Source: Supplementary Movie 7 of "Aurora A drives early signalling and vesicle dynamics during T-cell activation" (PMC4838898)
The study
The authors block Aurora A, with the inhibitor MLN8237 or by gene deletion, in human and mouse T cells and examine microtubules, vesicles, actin and signalling when the T-cell receptor is stimulated.

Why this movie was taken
It is the control (no inhibitor; vehicle, DMSO) for a matching movie of inhibitor-treated cells. A human Jurkat T cell expressing CD3ζ-mCherry (a T-cell receptor complex subunit carried on vesicles) sits on glass coated with stimulating anti-CD3/CD28 antibodies, which induces a synapse-like contact. TIRF imaging shows only about 200 nm above the glass; one image per 100 ms, about 1 min, clock printed. Red spheres are vesicles detected by Imaris software; lines are their trajectories, coloured by time (blue early, red late). The inset appears to be the raw mCherry fluorescence and the grey shape the cell footprint (neither is labelled). Scale bar 4 µm.

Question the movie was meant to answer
How many CD3ζ vesicles are there near the contact surface, and where, how and how fast do they move?

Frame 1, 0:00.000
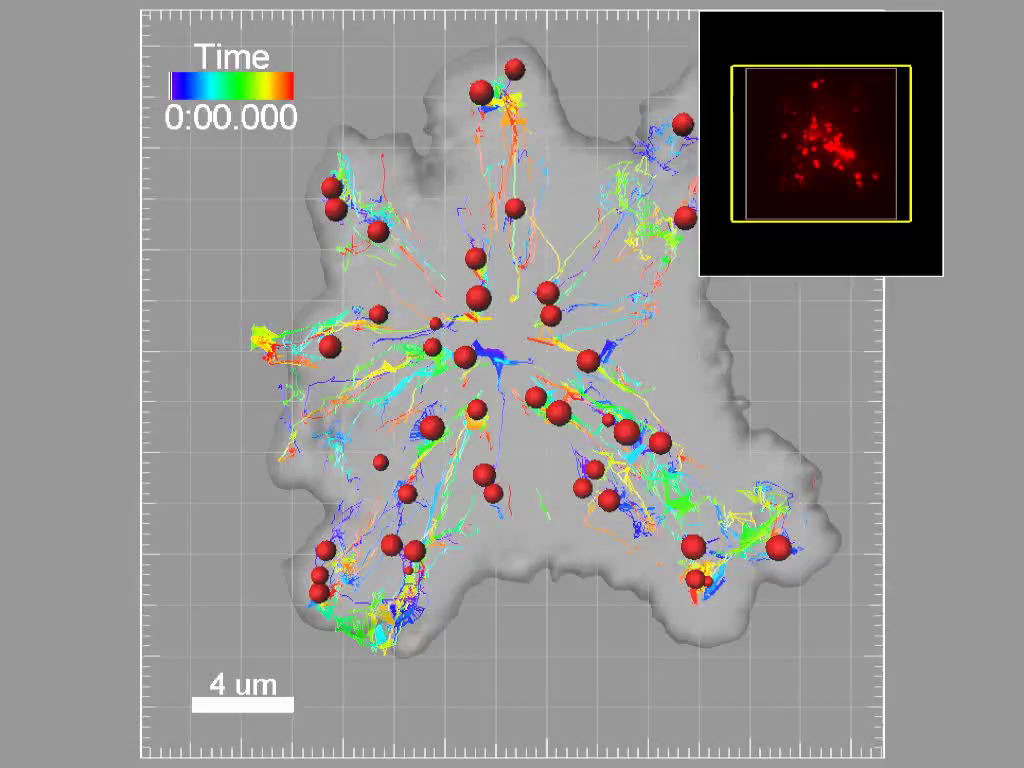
This Jurkat T cell has settled on anti-CD3/CD28-coated glass as if against an antigen-presenting cell, spreading into a broad, lobed contact over 20 µm across. CD3ζ-mCherry marks a signalling subunit of the T-cell receptor, both at the surface and on intracellular vesicles. In other T-cell work, the centrosome moves toward the synapse and microtubules fan out beneath the membrane, letting dynein and kinesin motors carry vesicles inward and outward; vesicular CD3ζ can feed the synapse and help sustain signalling. The experiment asks how much of this pool reaches the contact and how it moves when Aurora A is active, as the baseline for the inhibited cell.

At time zero the cell already holds roughly forty detected vesicles within about 200 nm of the glass, some around the centre and others out in the lobes, so it is past early attachment. The whole minute's trajectories are drawn in advance. Many run as long, fairly straight spokes converging on a central region, which suggests transport along microtubules from a centrosome docked there, though neither is labelled. Toward the lobe tips many tracks tangle into knots, probably vesicles leaving their tracks or becoming confined, perhaps in cortical actin. Early and late segments intermingle across the contact, so traffic continues throughout the minute.

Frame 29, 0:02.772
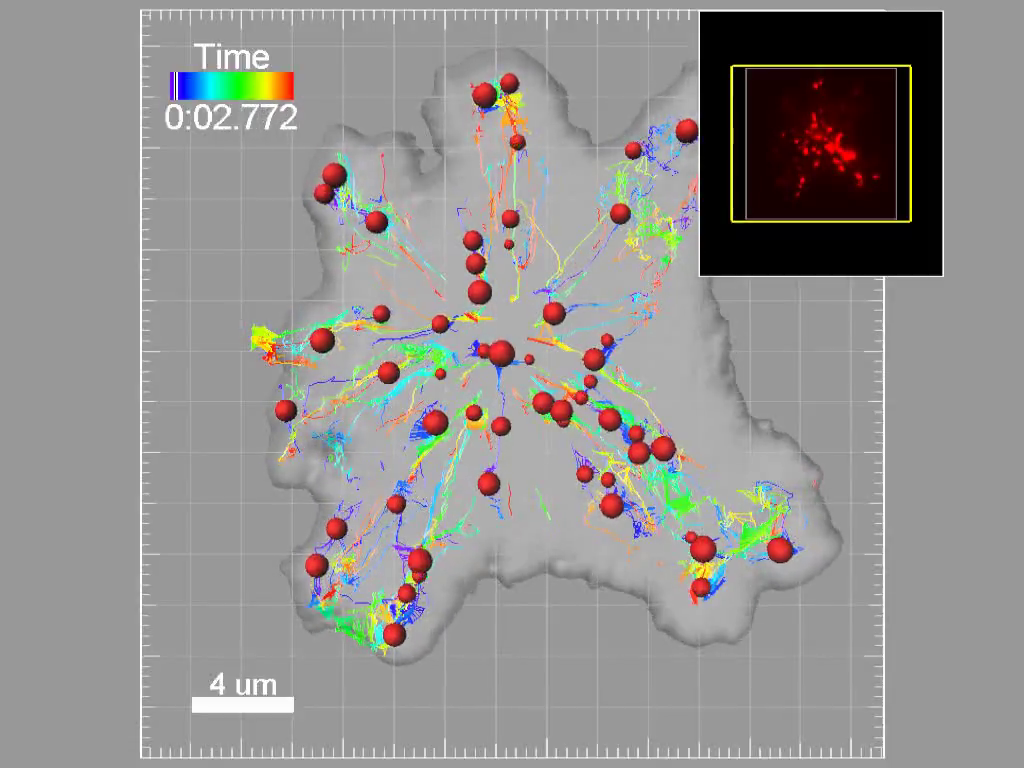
The cell is moving CD3ζ vesicles both outward and inward along the same radial array. One vesicle leaves the central region and runs about 4 µm up a spoke into a lobe in roughly 2.5 s, fastest midway and then stalling. Another waits beside the centre for over a second before moving about 2 µm outward. On a different spoke, one of two overlapping vesicles separates and travels about 2 µm toward the centre at roughly 1 µm/s while its neighbour stays put. Straight runs at 1–2 µm/s fit motors on microtubules, probably kinesin outward and dynein inward, and are too fast and directed for diffusion or actin retrograde flow.

The lower lobe opposite the broad arm is the busiest: one vesicle moves about 2 µm inward along its outer side while others shift about 2 µm toward the tip along the other side. Elsewhere most vesicles barely move, including those at the other lobe tips, so tethering or pausing is common. Detections rise from about forty to fifty, many of them small; vesicles may be entering the evanescent field, or dim ones crossing threshold. One stationary vesicle disappears, but fusion cannot be distinguished from its moving deeper or a missed detection.

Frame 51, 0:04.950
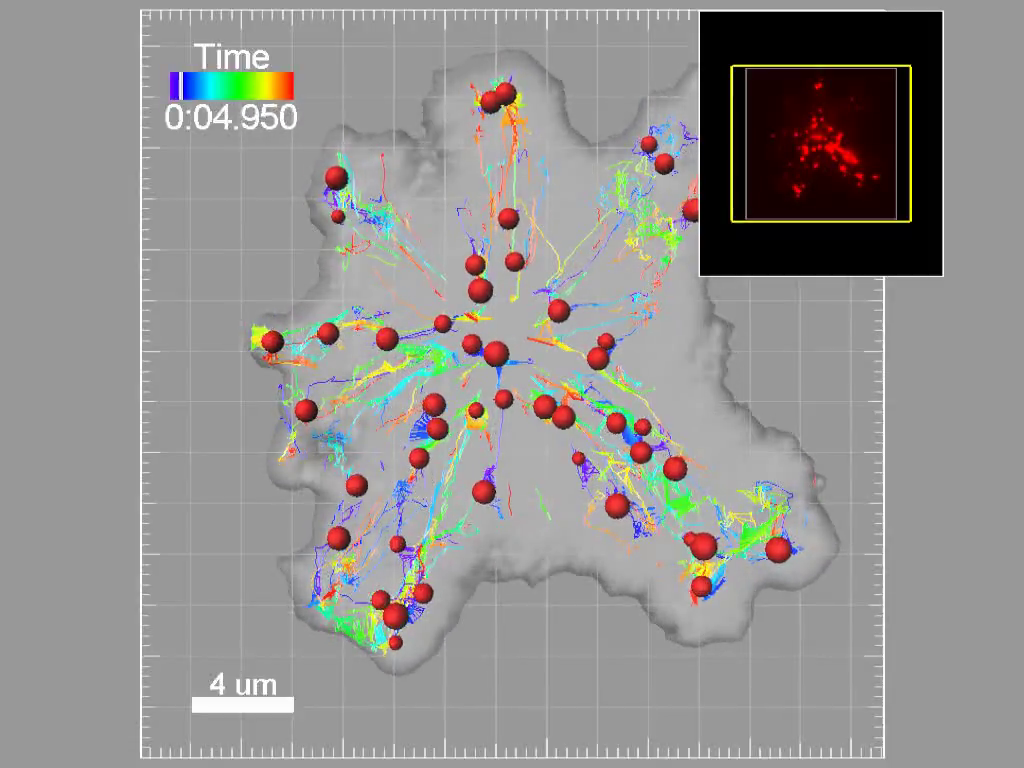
The cell keeps sending CD3ζ vesicles out along the radial array, each run starting and stopping independently. On the left-hand side of the contact, one vesicle runs about 3.5 µm outward in 1.8 s, turns near the cell edge between the left-hand arm and the lower lobe, and stops. In the left-hand arm, a vesicle parked beside the centre seems to split at about 0:04: one part leaves outward, covering 2 µm in about a second, while a smaller spot stays. This could be fission, or two unresolved vesicles of which only one engaged a motor. Bursts near 2 µm/s after seconds of rest suggest switching between tethered and motor-driven states, probably kinesin here.

Inward transport is slower now. The vesicle that was travelling centreward, probably the same one as before, gains another 1 µm and decelerates beside the centre; another appears and creeps inward at about 0.5 µm/s. Most vesicles in the broad lower arm and its tip hardly move. Detections ease to the mid-forties, so the earlier rise was not sustained recruitment.

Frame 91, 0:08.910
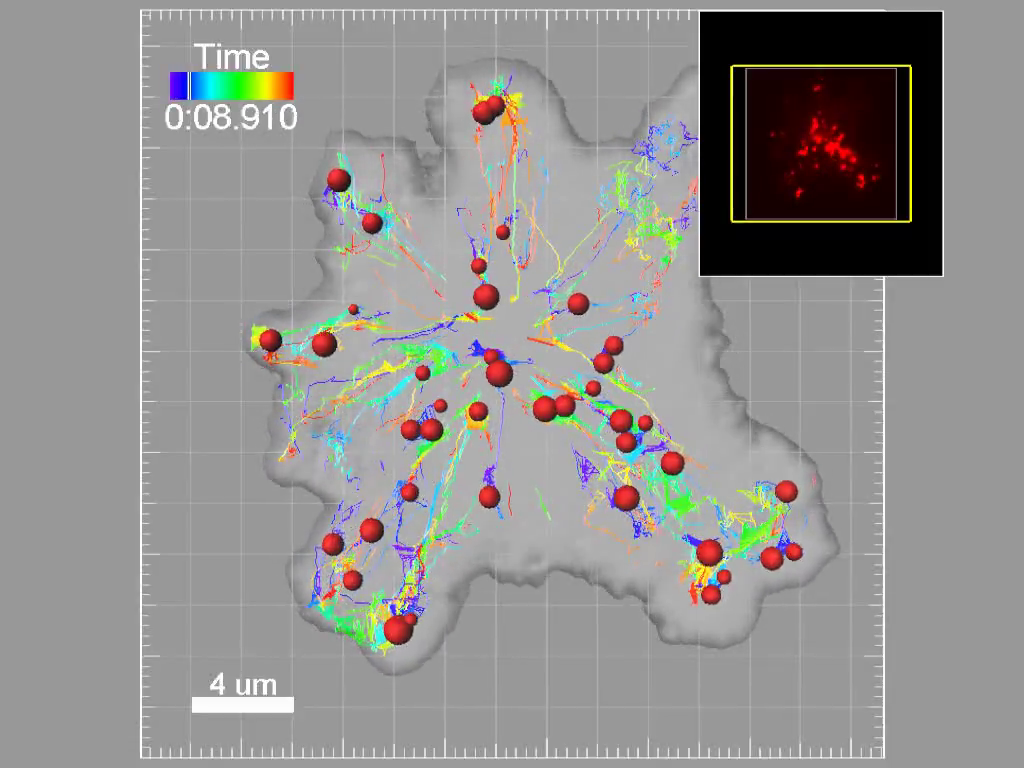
A CD3ζ vesicle reverses in the left-hand arm, and the cell's clearest transport is now inward. The vesicle that left the centre at about 0:04 stops briefly near 0:05.3, then runs back about 2 µm in a second and slows to well below 1 µm/s as it nears the smaller spot it had left. Outward and return runs on one cargo fit kinesin and then dynein gaining the upper hand; both vesicles are undetected by 0:08.3. Above the centre, another becomes detectable at about 0:05.9, travels over 2 µm inward past a nearly stationary vesicle, and overlaps a large one beyond it.

At the centre, vesicles crowd together and several detections collapse into fewer, one large. That could be clustering around the centrosome, or fusion, but overlapping spots merged by the software would look the same. Just below it, a pair gives way to four spots, one creeping centreward.

One vesicle moves about 1.5 µm toward the broad lower arm's tip, then stalls. In the lower lobe opposite it, a spot separates from a stationary neighbour, slides about 2 µm along the edge and then appears to turn and head some 2.5 µm inward, so even peripheral vesicles remain mobile.

Detections hover near forty, suggesting exchange with deeper cytoplasm without net recruitment.

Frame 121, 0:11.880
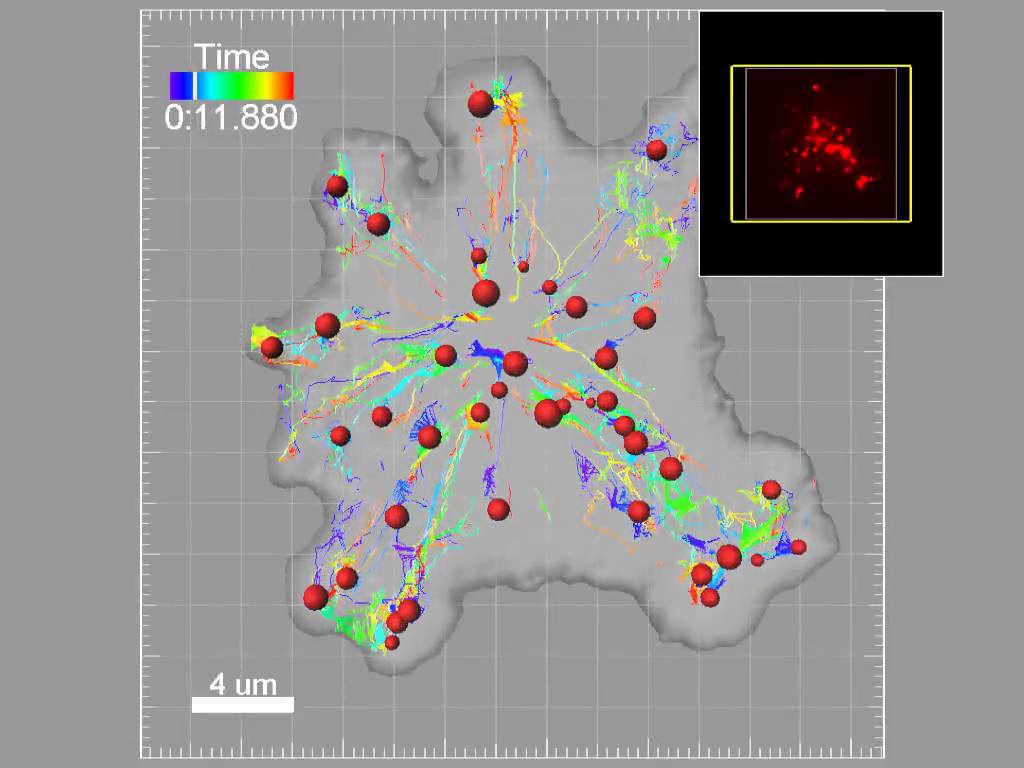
The cell is moving neighbouring CD3ζ vesicles in opposite directions in the lower lobe opposite the broad arm. One runs about 2 µm outward to the tip in 0.8 s, at roughly 2.5 µm/s, while the vesicle beside it continues inward, covering about 1.5 µm by 0:09.7. Separate motors, probably kinesin and dynein, must be acting on adjacent cargo.

In a lobe that had no detection in its visible part at 0:08.9, a small vesicle appears partway along at about 0:09.9, and its detected spot enlarges in place, probably as it settles closer to the glass. A vesicle is near the tip, about 1.6 µm farther out, by 0:10.9; it may have run there in about 0.6 s, although a second spot appears there at 0:10.7, so a replacement is possible. On a spoke leading toward the same lobe, one of two neighbours pulls away about 1.6 µm outward, mostly between 0:10 and 0:11, while the other stays put.

At the centre, the large spot resolves into two to four, which drift apart by well under 1 µm. This favours crowded, overlapping vesicles over fusion for the merging seen earlier.

Two vesicles become detectable midway out on the opposite side, yet the total stays near forty, so vesicles are redistributing or exchanging with deeper cytoplasm without net accumulation.

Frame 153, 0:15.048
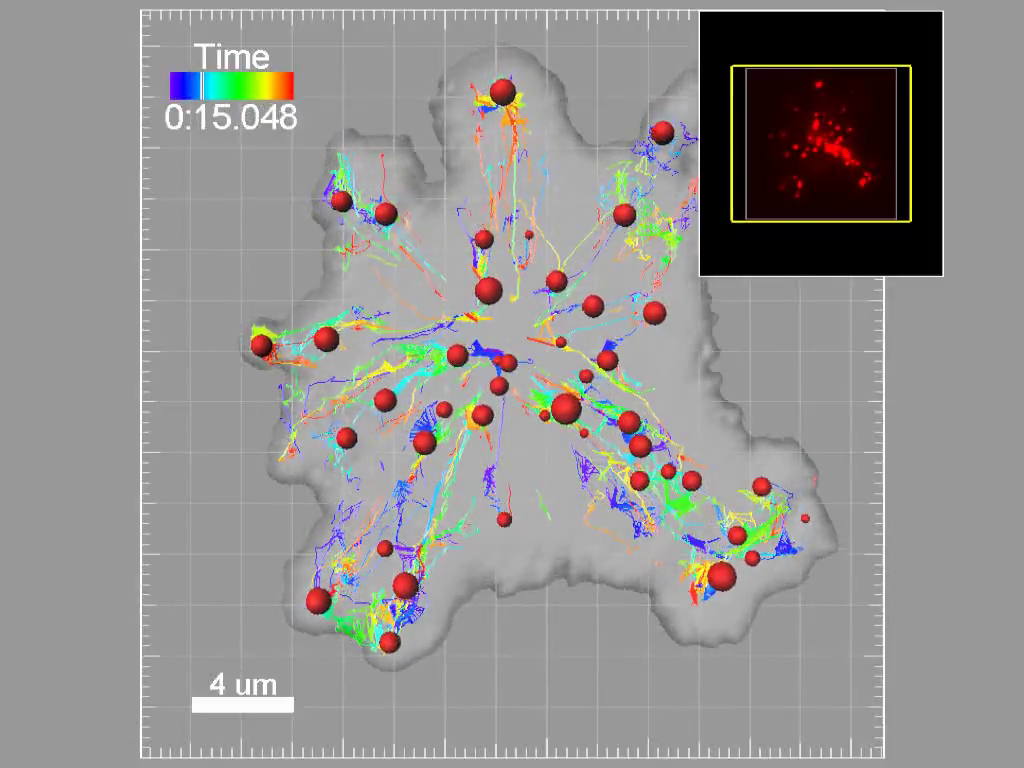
The cell is now carrying CD3ζ vesicles inward from the two lower arms. On the inner side of the broad lower arm, a resting spot resolves into two at about 0:12.3; one part runs about 2.5 µm centreward at nearly 2 µm/s, then slows below 0.5 µm/s after 0:13.9, over 3 µm in all. Its detected spot shrinks as it slows, so it may be rising out of the evanescent field. The other part shifts briefly outward and is lost. Two more vesicles follow in the same arm, one creeping about 1.8 µm inward and one leaving a spot near the tip at about 0:13.9 to cover nearly 2 µm. In the opposite lower lobe, what appears to be one vesicle leaves the tip cluster after 0:13.9 and covers almost 2 µm inward in 1.2 s. These bursts fit dynein. Outward movement is slower: a small vesicle above the centre creeps about 1 µm outward over the interval.

In the lobe beside the inset, a second vesicle becomes detectable, but detections drop out, so its path is uncertain. Below the centre, crowded spots merge into a large one with smaller ones beside it; crowding remains likelier than fusion. The total stays near forty, without net recruitment.

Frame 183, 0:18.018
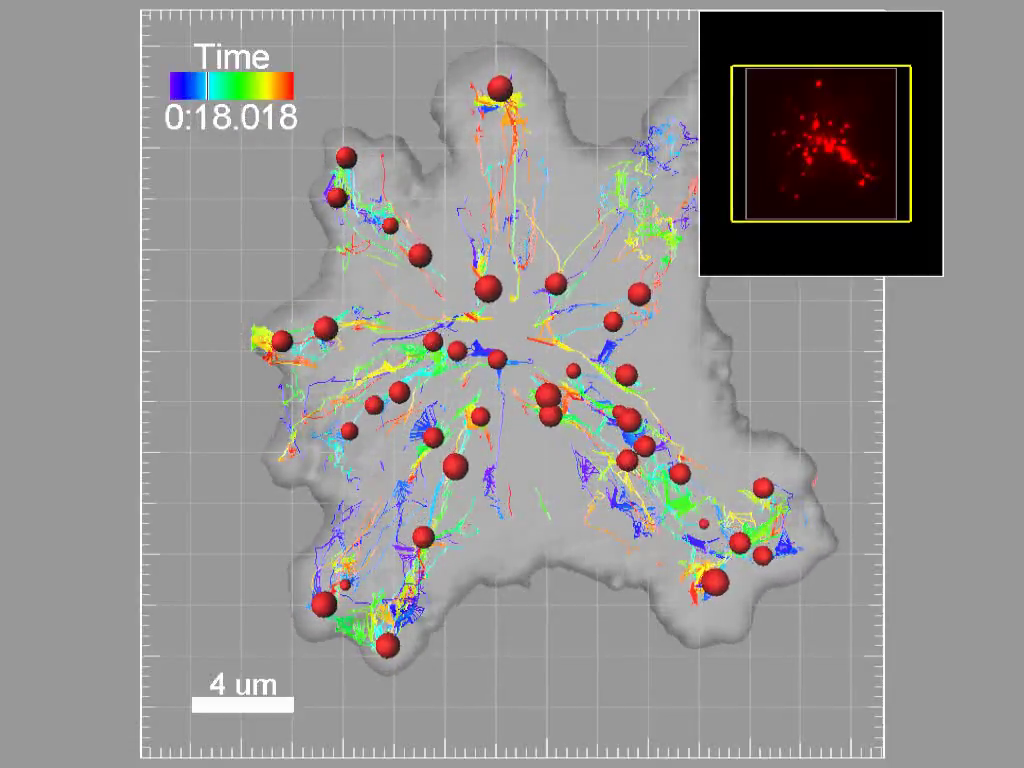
The cell is running dynein-like and probably kinesin-driven CD3ζ transport at once. In the lower lobe opposite the broad arm, the inward traffic seen earlier strengthens: a close group of two or three vesicles covers about 4 µm at roughly 2.5 µm/s until 0:16.6, then slows sharply and collapses to one detection by 0:17.4, probably through crowding. In the smallest lobe on the upper side, another vesicle rests until about 0:16.6, then moves nearly 2 µm inward, with a smaller spot appearing behind it.

Meanwhile, a vesicle runs nearly 2 µm outward toward the top lobe in 0:15.4–0:16.0, then slows, stalls and is undetected by 0:18. Below the lobe beside the inset, two vesicles approach and seem to pass each other around 0:17.4, suggesting opposing motors on neighbouring or shared microtubules, although their identities could have switched.

The visible part of that lobe loses its detections, through exit from view or from the evanescent field. The total nears the high thirties: cargo is redistributing without net accumulation.

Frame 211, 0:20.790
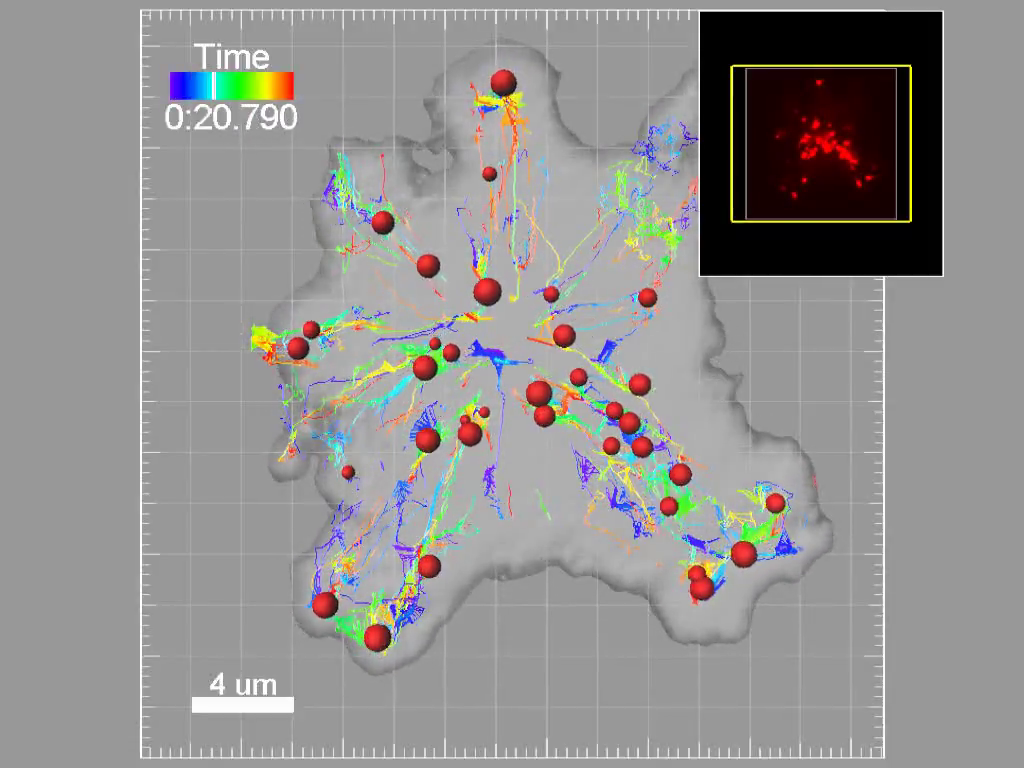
The cell is now drawing CD3ζ vesicles toward the centre from several sides, in runs that start briskly and slow as they arrive. On the side below the inset, one vesicle covers about 2 µm inward, starting above 1 µm/s and slowing to about 0.5 µm/s. On the left-hand side, a leading vesicle travels almost 2 µm inward while one behind it covers nearly 3 µm, reaching about 2 µm/s and catching up. Their different speeds fit dynein acting on each cargo better than sliding of one shared microtubule; crowding near the centre may slow them. A vesicle below the centre moves about 1.4 µm, then halts beside another at about 0:20.2.

Outward transport is as fast. In the lower lobe opposite the broad arm, a vesicle apparently runs about 3.5 µm to the tip by 0:19.4 at 2–3 µm/s and stays there, although another detection nearby makes its origin uncertain. The smallest lobe's tip loses its vesicles: one fades, while another runs about 2 µm inward by 0:19.8 and merges with a neighbour's spot.

Detections fall to the mid-thirties; some loss reflects spots merging, so fusion with the membrane cannot be inferred.

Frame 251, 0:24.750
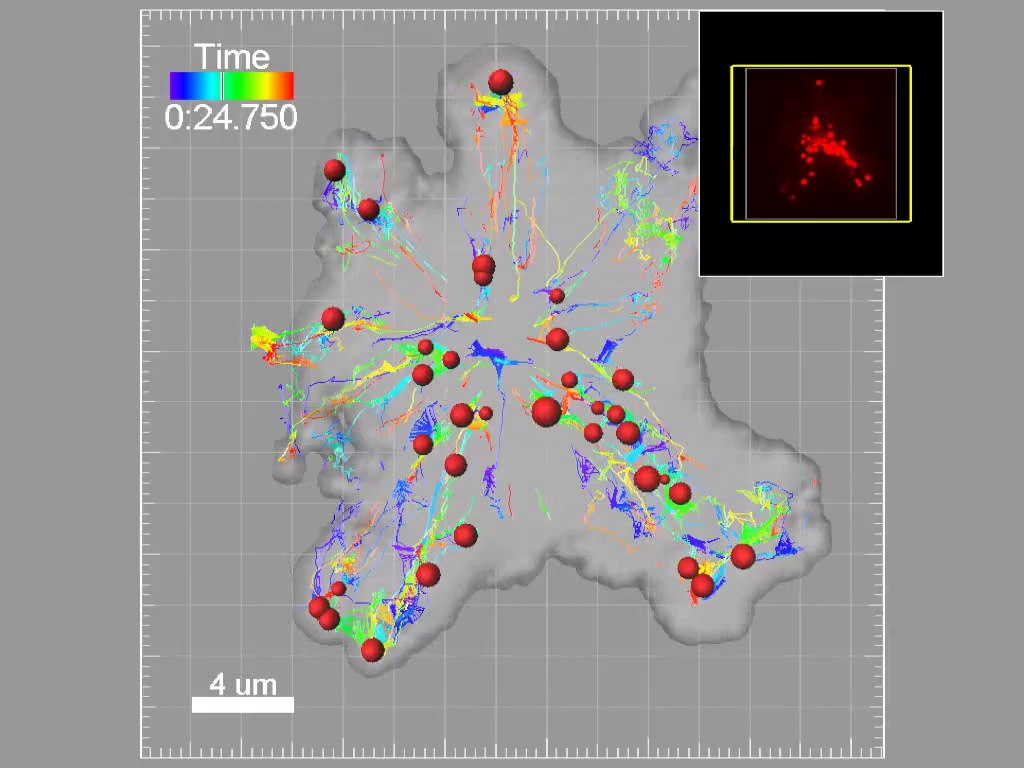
The cell is now moving CD3ζ vesicles mostly in short, independent steps, with no clear multi-micrometre fast run. Below the centre, one vesicle creeps about 1.5 µm inward at roughly 0.4 µm/s, while its neighbour leaves the cluster after about 0:22.8, moves about 1 µm outward and stalls by 0:24.2. Opposite motion side by side argues against one sliding or bending microtubule carrying both; separate motors on neighbouring microtubules are likelier. A smaller spot remains near the first vesicle's starting place, perhaps a previously unresolved companion.

The point where the spokes converge, which usually held one to three vesicles until about 0:19, now holds none. Above it, one spot resolves into a pair that shifts about 1 µm outward, while two near the broad arm's base merge, briefly separate and merge again, fitting crowding better than fusion.

Between the left-hand arm and the lower lobe, a vesicle's detected spot enlarges, shrinks and disappears by 0:24.2, probably approaching and leaving the glass. Another becomes detectable at the base of that lobe. Detections hold at about 34, so losses and arrivals nearly balance.

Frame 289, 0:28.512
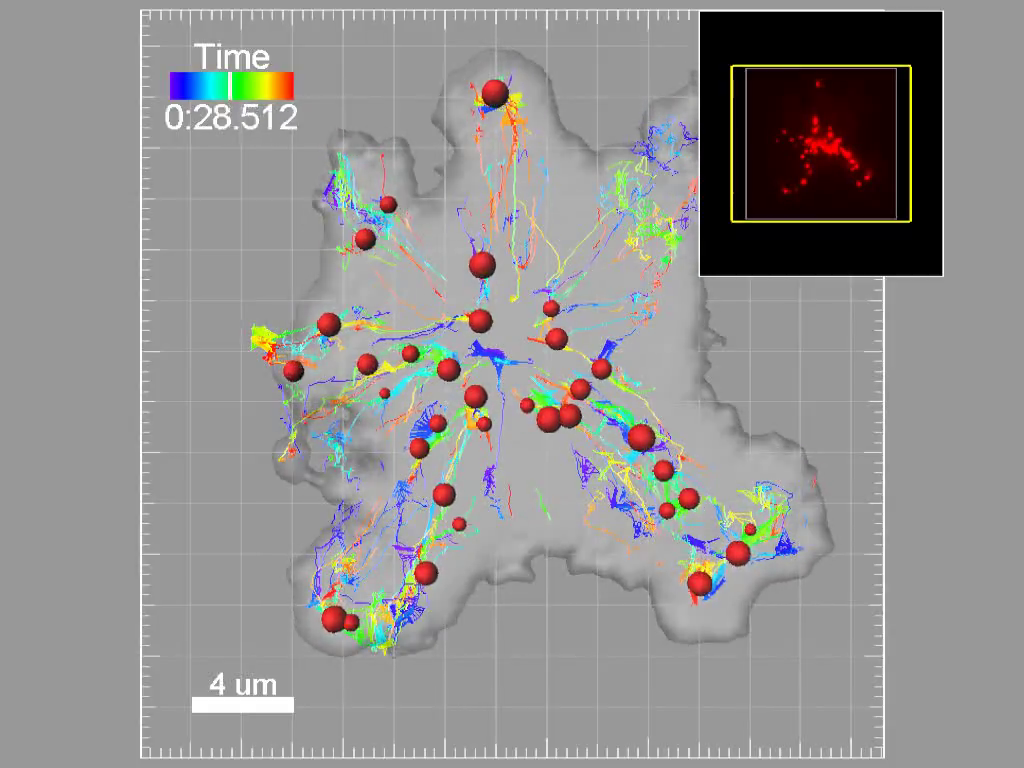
Another CD3ζ vesicle reverses direction. Near the spokes leading to the lobe beside the inset, the vesicle runs about 1.2 µm outward until 0:26.1, its detected spot enlarging. It then returns about 1.5 µm by 0:27.3 at just over 1 µm/s, shrinks and stops near where it began. Like the return seen in the left-hand arm near 0:05, this fits kinesin and dynein on the same cargo, with the balance switching, better than a fixed direction per vesicle; elastic recoil of a bent microtubule is a weaker alternative.

Elsewhere transport is slow. Below the centre, the inward creep decelerates almost to rest, while a vesicle farther out drifts about 1 µm outward. On the upper side of the broad arm, another moves about 1 µm inward by 0:26.5 and stalls. In the left-hand arm, one becomes detectable at about 0:26.5 and moves nearly 2 µm inward at about 1 µm/s.

A large vesicle becomes detectable just above the centre by 0:25.3 and stays, probably having settled from deeper cytoplasm. At the lower lobe's tip, one disappears after 0:26.5 as the footprint there shrinks by under 1 µm, perhaps local retraction. Detections remain near 34.

